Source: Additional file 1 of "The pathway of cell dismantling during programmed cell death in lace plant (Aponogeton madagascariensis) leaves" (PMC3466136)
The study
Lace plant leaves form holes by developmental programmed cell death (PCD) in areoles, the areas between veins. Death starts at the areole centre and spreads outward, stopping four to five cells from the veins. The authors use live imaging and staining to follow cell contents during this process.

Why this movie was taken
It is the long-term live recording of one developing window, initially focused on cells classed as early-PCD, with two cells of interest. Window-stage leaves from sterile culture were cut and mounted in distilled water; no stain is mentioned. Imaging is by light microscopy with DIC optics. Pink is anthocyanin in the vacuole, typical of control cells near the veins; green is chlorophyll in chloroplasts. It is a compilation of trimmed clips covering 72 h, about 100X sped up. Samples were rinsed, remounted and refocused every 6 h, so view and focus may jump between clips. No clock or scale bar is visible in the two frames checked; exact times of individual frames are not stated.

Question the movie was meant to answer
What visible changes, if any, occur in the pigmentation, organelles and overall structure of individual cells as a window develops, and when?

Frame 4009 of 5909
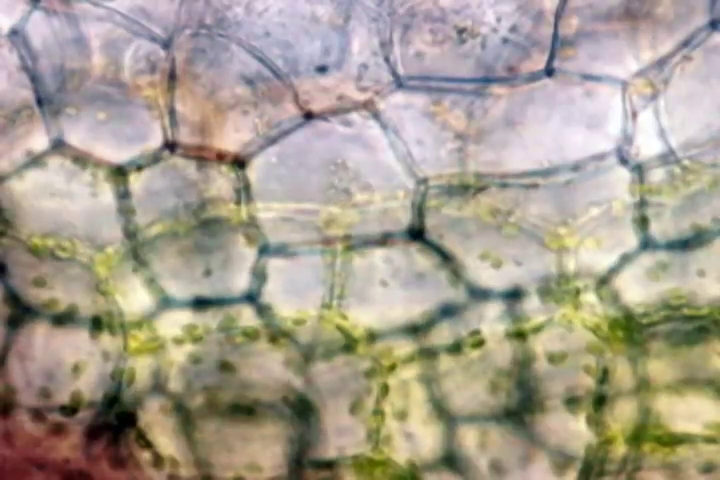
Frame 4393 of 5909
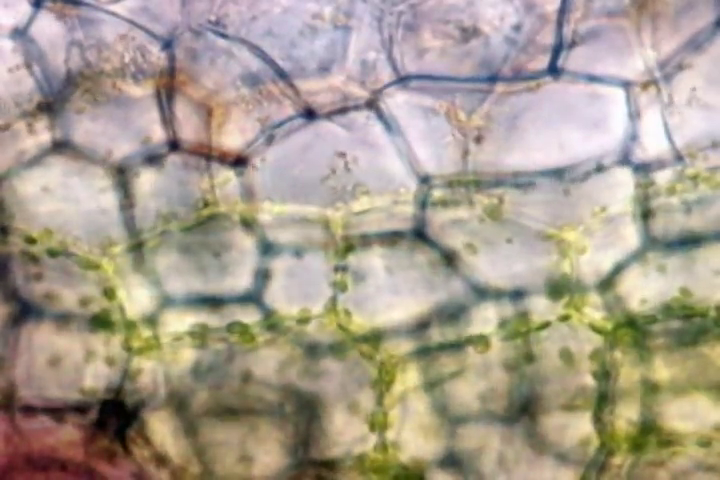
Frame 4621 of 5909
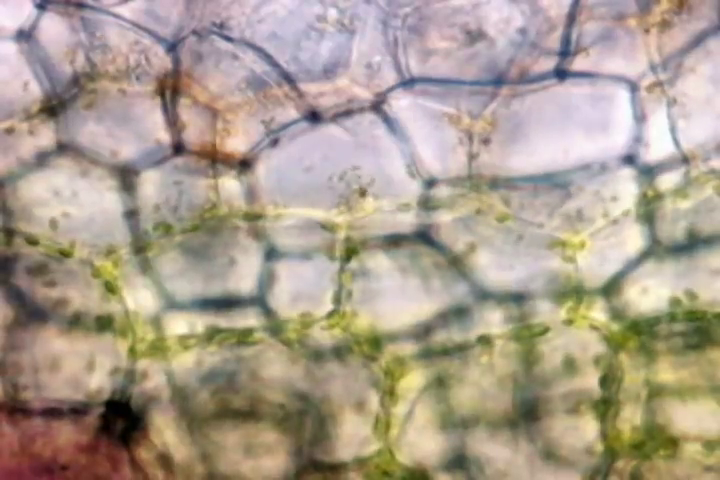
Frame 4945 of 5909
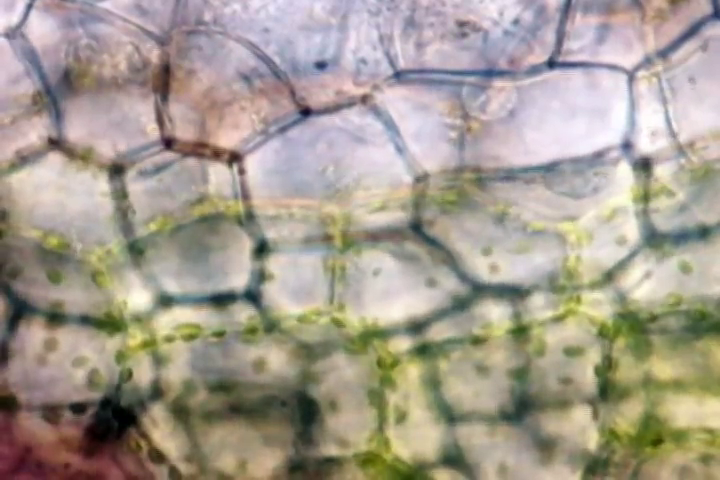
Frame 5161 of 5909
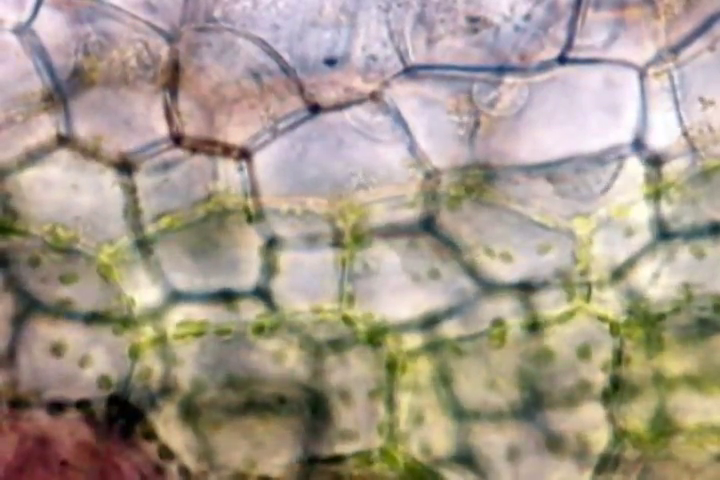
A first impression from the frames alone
Displaced nuclei, and bodies that may be nuclei, lie against walls facing already dying cells. Seen: the first cell's labelled nucleus lies on the wall shared with the browned cell. The second cell's labelled nucleus lies on its interior-side wall. The dome in the next cell lies on the wall shared with the second cell, and nested arcs in the aggregate cell sit on its interior-side wall. Known: the authors attribute nuclear displacement to vacuole swelling, which alone gives no reason to favour one wall; in other plant tissues nuclei can migrate toward a wounded neighbour. Inference: nuclear position may be guided by the dying neighbour, through a signal, the cytoskeleton or loss of neighbour turgor. Only two of the four bodies are labelled as nuclei, so chance is a serious alternative.

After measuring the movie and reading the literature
Dying leaf cells' nuclei beside already-dead neighbours
In this leaf four nuclei or nucleus-like bodies rest on walls shared with dead or dying cells, but none of the four was seen moving there, and two of the four were in place before the neighbour visibly collapsed, so attraction by a dying neighbour is not shown.

Not tested, and not testable here: nuclear identity by stain, depth, and a sample large enough to exclude chance. What follows concerns four bodies in one leaf piece.

The lace plant makes holes by killing cells from the middle of each areole outward. Late on, the vacuole swells and the nucleus is pushed to the cell edge. The first reader saw four nuclei or nucleus-like bodies facing dying cells and asked whether the dying neighbour guides them.

The placement holds in 4 of 4 bodies, of which 2 are labelled nuclei. The first lies against a browned cell; the second lies on its upper wall, below a cell with dispersed contents from 3221. A granular dome and a set of arcs are unlabelled.

The order in time does not support guidance. None of the 4 was seen to travel. The second nucleus appears at 4631, which is a refocused clip. A dome already lies at about the same place on that wall at 2501-2691, while the cell above still looks intact. The granular dome is present by 4651, about 1,000 frames before the second cell breaks up. So 2 of 4 precede visible collapse next door. The other 2 are first readable after their neighbour browned or collapsed and could fit guidance. That the early dome and later nucleus are the same is an inference. My motion measure goes partly against me: the upper cell's granules are as steady at 2401-2681 as after death, so it does not prove that cell was alive.

Other movies do not show the pattern as a sequence (0 of 5). In the S4 file one nucleus sits from the start on the wall of a cell labelled as collapsing only at 1681. In S5 the labelled nucleus faces a cell that does not visibly collapse. S2 nuclei lean to the interior with no collapsed neighbour; S6 and Figure 6B are mixed.

Figure 1D-G shows this same field rotated, but marks pigment loss and membrane collapse, not nuclear direction. Figure 5B shows wall-hugging nuclei in early-stage cells. The paper reports displacement by vacuole swelling, without a preferred wall in the passages read; a later lace plant paper agrees.

Most likely these are ordinary peripheral nuclei, with wall choice from chance or earlier geometry, and side-wall nuclei being the easiest to see. A weak possibility of polarity along the death gradient remains, with cases for and against. The cause is untested.

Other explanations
1. Nuclei polarised to the areole interior before neighbours die (about 12%). For: S2, 2-3 nuclei on walls away from the purple vein side; the second cell's early dome. Against: in the S4 file a nucleus sits on the wall toward the vein side (green and purple at left); in S6 one nucleus sits on a wall toward the greener side; Figure 6B mixed.
2. Nucleus drawn to a dying neighbour by signal, cytoskeleton or turgor loss (about 8%). For: 4 of 4 placements; first cell and arcs compatible; in Figure 6B one nucleus is on a wall shared with a dead cell. Against: 2 of 4 bodies precede visible neighbour collapse; S4 file and S5 nuclei. An early invisible signal is not excluded.
3. Focus and selection artefact, explaining the apparent arrival and part of the 4 of 4 (combines with the main explanation): only bodies cut edge-on at side walls show as domes, and clips are refocused and joined.
4. The dome and arcs are vesicles or tonoplast folds (about 5% as the full account; undecided for those 2 bodies). The dome holds granules and flattens to a lens at 5401-5801.

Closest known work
Nearest opened paper: PMC3466136, the source (passages and all figures): same displacement to the plasma membrane by vacuole swelling; only the wall-by-wall placement in 4 bodies is extra.
PMC4302576 (passages read): same account of late-PCD displacement; nuclear displacement also in treated non-PCD cells, attributed to vacuole dimensions; no direction.
PMC1087855 (passages read): cells abutting a wound show nuclear contraction and collapse; no nuclear migration to the wound in those passages.
PMC3982112 (abstract only): review of plant nuclear movement in development, signalling and disease; I did not read whether it covers wounded neighbours.
Left as new: nothing established.

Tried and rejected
Granule-motion correlation to date the upper cell's death: short lag gave no contrast; longer lag was frozen from 3391 but equally high at 2401-2681, so dating rests on the visible change at the 3201/3221 cut. First cell's nucleus before 3221: not readable. Wall-direction tally across movies: too few datable neighbours for statistics, none claimed. S4 file re-examined at full size: one usable nucleus. Searches for nuclei moving to wounded or dead neighbours: no direct match beyond a general review.

